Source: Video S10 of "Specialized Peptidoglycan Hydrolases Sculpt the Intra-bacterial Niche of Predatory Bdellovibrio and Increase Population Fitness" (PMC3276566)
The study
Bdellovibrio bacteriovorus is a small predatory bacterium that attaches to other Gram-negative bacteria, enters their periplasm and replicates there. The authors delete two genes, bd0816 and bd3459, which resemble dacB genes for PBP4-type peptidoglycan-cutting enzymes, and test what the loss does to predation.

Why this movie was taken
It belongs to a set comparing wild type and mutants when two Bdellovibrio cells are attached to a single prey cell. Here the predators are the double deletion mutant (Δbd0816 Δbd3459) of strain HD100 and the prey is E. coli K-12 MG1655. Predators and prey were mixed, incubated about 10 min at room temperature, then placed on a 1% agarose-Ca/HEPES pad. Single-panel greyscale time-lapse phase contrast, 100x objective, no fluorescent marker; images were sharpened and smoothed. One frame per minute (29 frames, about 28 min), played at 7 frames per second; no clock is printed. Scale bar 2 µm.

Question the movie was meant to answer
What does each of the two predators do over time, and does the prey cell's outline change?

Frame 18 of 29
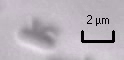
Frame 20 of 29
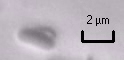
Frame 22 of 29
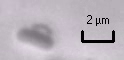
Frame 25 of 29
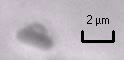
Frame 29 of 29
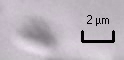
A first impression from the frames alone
The curved predator exchanges its joined and free ends, possibly via a stage with both ends on the prey. Seen: early on the cell joins the prey near its midpoint and its other end hangs free toward one pole (clear in frame 12). In frames 21-25 both limbs come down to or very near the flank, closing a loop around a pale gap. In 26-28 the former base is lifted and free, and the cell joins by the former free end. Known: attachment leading to entry is normally through one specialised pole. Inference: the invasive pole may have been the far end all along, or the cell may have tested one end, bridged and let go, or it may have rolled over about a hidden contact. A looping, end-over-end relocation by an attached predator would be unusual. The loop could also be projection, with one limb passing above the prey.

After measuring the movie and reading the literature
Left-out predator shifts along prey, contact end unclear
In one filmed event, after one predatory bacterium entered the prey, its curved companion shifted by roughly half to one micrometre along the prey's side and its outer end came down near the prey, but the movie cannot show which pole was attached.

The tests that would settle this, a pole label and depth imaging, cannot be run on this movie, and it is one event. A pole exchange is therefore not shown.

Two double-mutant Bdellovibrio sit on one E. coli. The straight one shortens and disappears into the prey by frame 20, while prey darkness rises and prey length hardly changes. What does the curved one, left outside, do next?

Through frame 19 its outer end stands free over a pale gap, 32-33 grey levels deep in frames 12 and 19. Then that end comes down: the gap is 7 levels in frame 21 and 2-4 in frames 22-24. In all four of these frames two dark feet bracket a lighter hollow. By frames 26-28 the right limb is the joined one. That much of the first reader's account holds.

The claim that the former base is lifted is weak. The gap below it is 9 levels in one of three frames and 2-7 in the others, close to what blur could give.

The arch does shift along the prey. Its fitted centre moves 14-17 px, about 1 um, against a fit uncertainty of at most 2 px in any frame. Its right edge, the only edge not confused with the first predator, moves just 6.4 px, 0.4 um, and in frame 26 lies close to its earlier range. The shift is thus 0.4-1.1 um. The arch stays convex outward with small tilt.

The best reading, at 42%, is a loosely held cell displaced or creeping along the flank. Reversible attachment, predator departures and slow two-way gliding on such pads are known, although gliding is said to need prior incubation. Against this, the joined places before and after nearly coincide, which favours a swing about one fixed site; the hollow at that site in frames 21-24 speaks against the swing. Replacement by another cell between frames is also possible, since visitors are common in other movies. The cause is untested.

It did not repeat in 0 of 5 other movies. The one comparable left-out predator, wild type in S7, kept tip and base within about 1 px over 40 unique frames. No left-out mutant was available for comparison.

The source paper scores this film only as one success of two; Fig 4 tallies outcomes, and Figs 3 and S2 show durations. None reports relocation. The nearest opened paper, PMC3983030, gives a single invasive pole and reversing gliding. What remains new is one shifting, left-out predator of uncertain contact end: a modest result.

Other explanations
(a) One fixed attachment, body swings over it. For: joined place before (s about 3 to 6) and after (about 3 to 5) nearly coincide, and the right edge moves little. Against: in frames 21-24 that place is the lightest part between two feet, and the arch is not foreshortened (16-19 px); an out-of-plane route is not excluded. 23%. (b) True exchange of touching pole through a two-ended bridge. For: outer end descends and the right limb is later joined. Against: lift of the former base is clear in at most 1 of 3 frames; no pole marker; the known invasive pole is single. 15%. (c) Another predator replaced it between frames. For: visitors appear and vanish in S3, S7 and S12; largest steps fall between single frames (19-21 and 24-26). Against: a cell is present in every frame. 13%. (d) Mostly overlap or focus. For: focus wanders and gaps are near the blur limit. Against: the centre shift is at least 14 px. 7%.

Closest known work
Nearest opened: PMC3983030: one specialised non-flagellar invasive pole; on 1% agarose/CaHEPES cells glide both ways and reverse; some long host-independent cells are predatory at both poles. Same substrate and question of pole use; left as new is only that one attached, left-out mutant predator shifted along an already invaded prey with an uncertain change of contact end. PMC10225642 (opened): reversible then irreversible attachment; no end exchange in passages read. PMC11003981 (opened): non-flagellar pole attachment, proposed pivot during entry, rapid arrivals and departures. PMC8938487 (opened): attachment and entry timed, no relocation in passages read. Abstract only: PMC4237445 (polar pili needed for predation), PMC6428892 and PMC11025332 (polarity proteins).

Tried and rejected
Threshold ellipse merged predators with prey; replaced by end and lower-edge registration. Left-edge tracking before frame 20 follows the first predator and was not used. Constant arch size as proof of identity dropped: radius varies with fit settings. End-over-end tumbling in the image plane is not supported: the arch stays convex outward with small tilt, though one-minute gaps could hide a fast turn. Repeated frames: none here, many near-duplicates in S7, S9, S11 and S12. Seven searches found no report of pole exchange by an attached Bdellovibrio; open titles and abstracts only.

